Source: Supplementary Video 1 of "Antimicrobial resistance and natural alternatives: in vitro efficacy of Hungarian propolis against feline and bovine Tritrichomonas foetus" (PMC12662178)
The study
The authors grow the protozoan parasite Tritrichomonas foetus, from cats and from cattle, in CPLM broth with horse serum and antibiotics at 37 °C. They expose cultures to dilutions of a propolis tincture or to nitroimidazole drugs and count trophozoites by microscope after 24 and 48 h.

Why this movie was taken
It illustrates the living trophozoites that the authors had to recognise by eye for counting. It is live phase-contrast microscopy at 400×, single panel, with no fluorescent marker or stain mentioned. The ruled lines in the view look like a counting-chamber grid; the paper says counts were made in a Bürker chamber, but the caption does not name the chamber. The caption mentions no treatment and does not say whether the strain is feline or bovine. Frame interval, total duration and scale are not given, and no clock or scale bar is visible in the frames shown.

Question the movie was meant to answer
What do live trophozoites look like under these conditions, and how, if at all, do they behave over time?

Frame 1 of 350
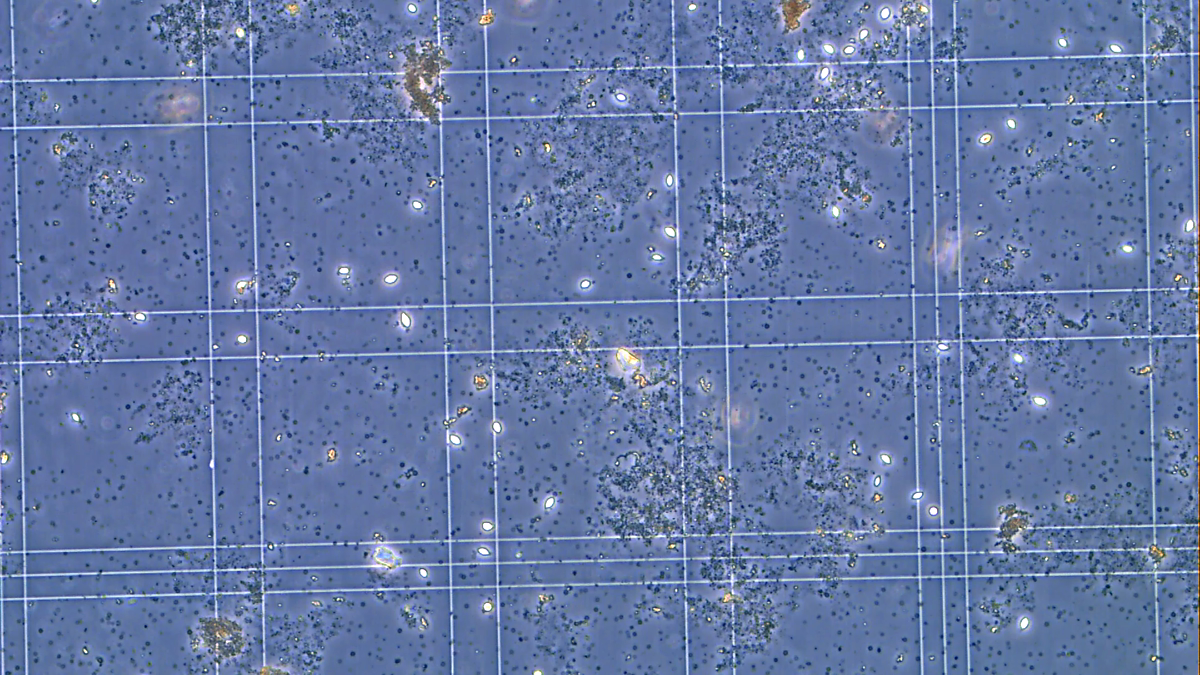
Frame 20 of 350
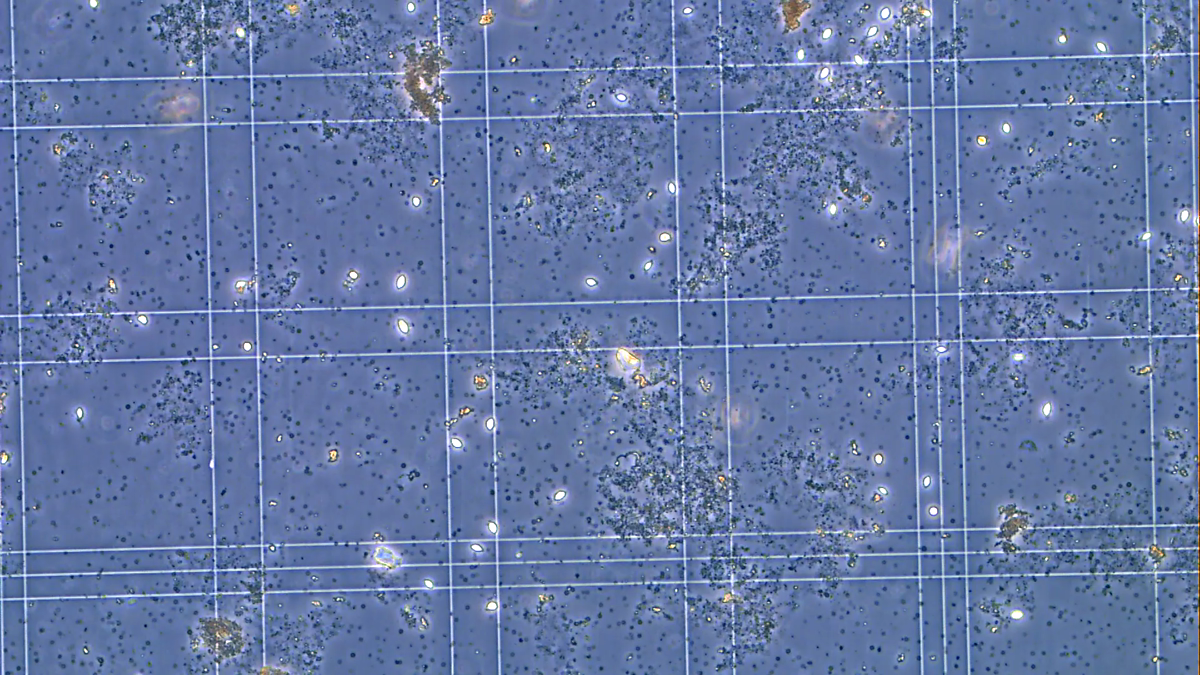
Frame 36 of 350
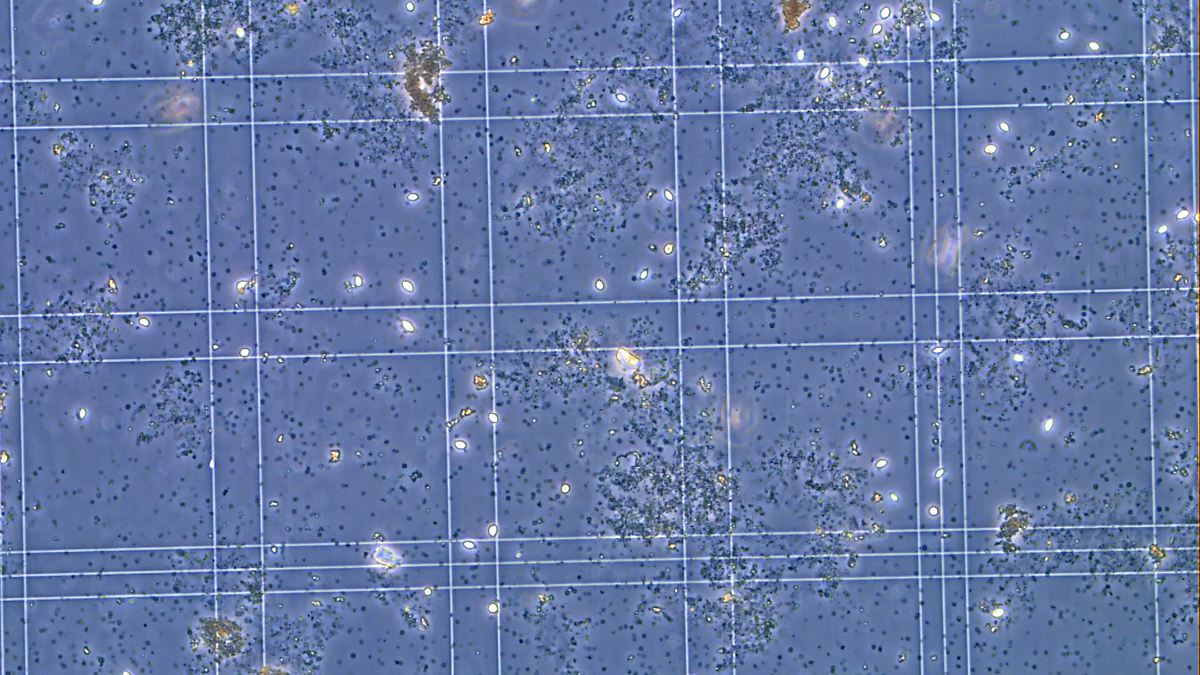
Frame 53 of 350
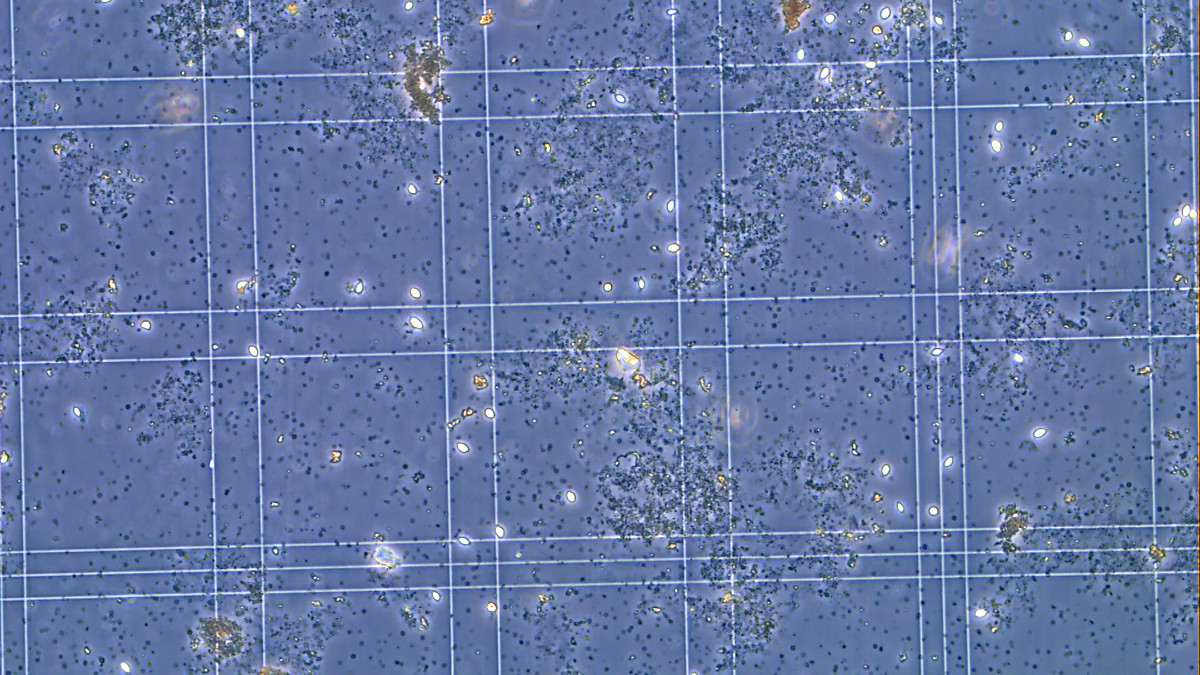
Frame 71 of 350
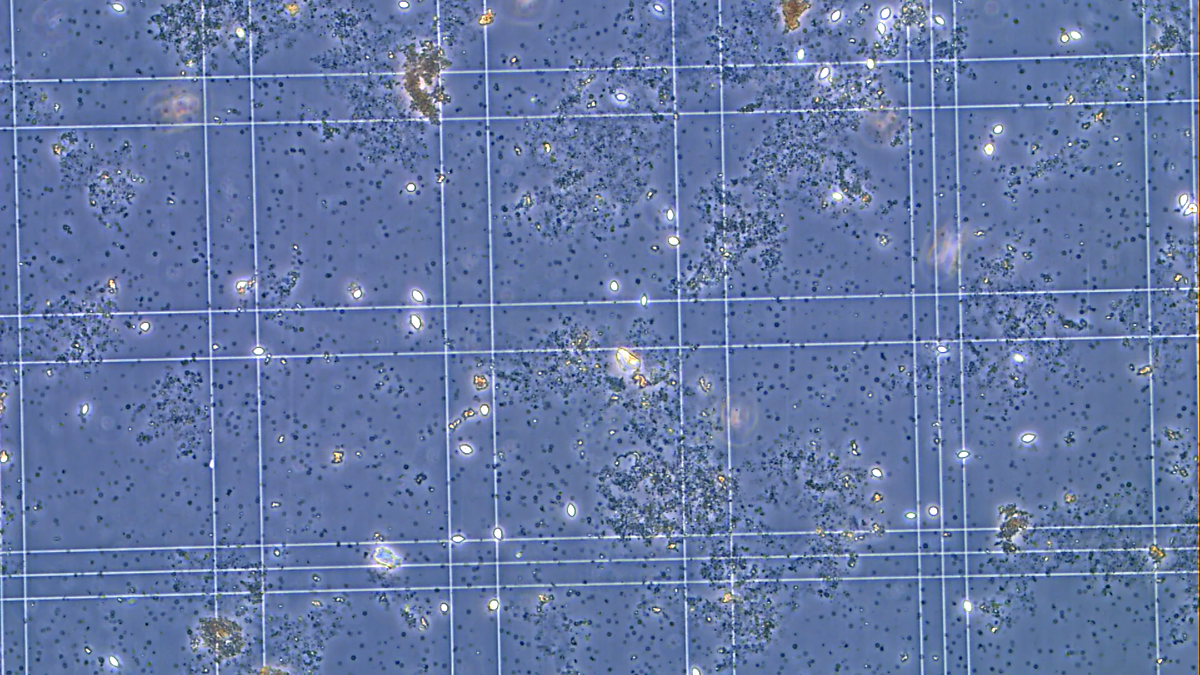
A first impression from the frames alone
Long swimming paths in the right part of the field bend slowly in one shared direction. SEEN by linking sheets: one spindle heads up-right (1-100), up-left (120-180), then down (190-240) and down-right (240-350), nearly a full counter-clockwise turn. A second goes up, then up-left, then down-left. A third shifts up, then left, runs down (120-290) and turns right (300-350). The large spindle bends from down to right and slightly upward (71-249). All are counter-clockwise as displayed, and the turning accumulates over far longer times than the rocking. COUNTEREXAMPLES, at overview resolution: a cell in the upper left goes up, right, then down (clockwise), and one climbing the left margin bends slightly clockwise. INFERENCE: a chiral flagellar apparatus near a surface could bias steering to one side, in which case path curvature is inherited from cell architecture and is not random tumbling. The notes treated successive legs of these paths as separate changes of heading.

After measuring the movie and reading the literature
Swimming parasites curve both ways, no shared handedness detected
Four Tritrichomonas cells picked out by eye do turn anticlockwise overall, but among 33 measurable cells in the same movie 20 turned anticlockwise and 13 clockwise, which is no better than chance, so a shared steering direction is not supported.

The claim is that swimming Tritrichomonas trophozoites bend slowly in one shared, counter-clockwise (CCW) sense, perhaps because their flagellar apparatus is chiral. The count does not support it: of 33 cells with enough path, 20 are net CCW and 13 clockwise (CW), p=0.30.

The tests that would settle handedness physically, whether the image is mirrored and whether cells lie on floor or coverslip, cannot be run on this movie. The remaining test, signed turning over the whole field, was run.

The four named paths exist. All four end net CCW when heading is followed, but they are unequal. Only the cell crossing the triple grid line makes a long, nearly unreversed turn, about 270 deg. The cell from the right edge gains about 50. The large spindle first turns 78 deg clockwise, before the quoted interval. The debris-patch cell gains most of its turn while almost stationary, and its sign reverses under a chord measure without drift correction.

Across the field, pooled turning is 6.9 deg per 100 px (-35 to 46), and turns beyond 90 deg number four each way. Leaving out the named cells, the right third has 4 of 9 CCW, or 1 of 7 after drift correction. Fluid motion is not the cause: granules drift right but the fluid rotates under one degree over the movie.

Results against this reading are these. An excursion score gives 11 of 15 CCW in the right third, p=0.048, but that region was chosen by eye and includes the named cells. Some persistence of turning appears at certain settings. And power is limited: a shared bias of 90 deg per 100 px would be found in over nine runs of ten, 60 in six to eight, 45 in about four. A weak bias therefore stays open.

Cause is untested. One cell hauls debris and circles clockwise throughout, and two cells change course around a contact near frame 90. I first argued that one of these loops both ways, but its size does not fix its identity, so that is dropped.

The paper describes jerky movement and tumbling; its count figures, table and graphical abstract show no paths. The nearest paper opened likens trichomonad flagellar motion to run and tumble, without signed curvature in the passages read. Wall circling of consistent sign is known in E. coli.

Verdict: curved paths seen; shared handedness not supported in this one movie.

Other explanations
1. Chiral flagellar apparatus giving one shared direction: strong bias about 4%, weak bias (below about 60 deg/100 px) about 12%. For: tracks 23, 31, 6, 21 turn strongly CCW; right-third excursion p=0.048. Against: tracks 20, 26, 12 turn strongly CW; 20 against 13 cells; no excess without the named cells. Weak bias would often be missed.
2. Opposite populations at floor and coverslip that cancel (about 5%). For: wide spread. Against: cells of both signs look sharp in the plane of the grid. Depth not measured, so untested. I had argued that one large cell loops both ways across a contact; its measured area overlaps too much after contact (medians 45-99 px) to fix identity, so I withdraw that argument.
3. Rotating fluid (under 2%). Rotation is under 1 deg per movie. The uniform drift does alter slow tracks (9, 10, 17), but not the balance.
4. Stage drift or decoding artefact (under 1%): debris fixed within 0.25 px.
5. Handedness private to each cell (about 10%, may coexist). For: tracks 12 and 21 keep one sign in all four quarters, 2 of 2 of the extreme turners examined that way, though picked for it; tracks 6 (one sign) and 26 (mixed) were also examined. Against: split-half correlations from -0.36 to 0.62, track 7 reverses, track 12 carries debris.

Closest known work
Nearest, opened in passages: PMC8630684, on T. vaginalis and T. foetus flagellar ultrastructure. It likens trichomonad flagellar motions to "run and tumble", nearly straight swimming alternating with abrupt reorientation, citing Lenaghan 2014 (not opened). Same: reorientation in trichomonads. Differs: no signed path curvature in the passages read. What is left as new here is only a null count in one movie.
PMC12041511 (passages): T. vaginalis doublet microtubules; a distinct beating pattern, no path handedness in the passages read.
PMC4438609 (passages): E. coli circles CW near no-slip and CCW near slip surfaces. Analogue of the proposed mechanism; bacterium, consistent sign.
PMC7617974 (abstract only): Chlamydomonas helical swimming from a non-planar beat.
No paper measuring signed path curvature in Tritrichomonas was found in checks.

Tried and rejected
Fluid rotation (too small) and stage drift (none). Frames where cells came close were removed. Three chord lengths, three window lengths and two drift corrections give no significant whole-field mean bias. Right-third excursion p=0.048 discounted as post hoc and non-independent; it is not supported by net turning or by leaving out the named cells. Same-sign tests vary from p=0.003 to 0.81, so persistence is unresolved. Identity by size across the frame-90 contact: withdrawn. One bulk drift value was applied; cells touching the floor may feel less flow.

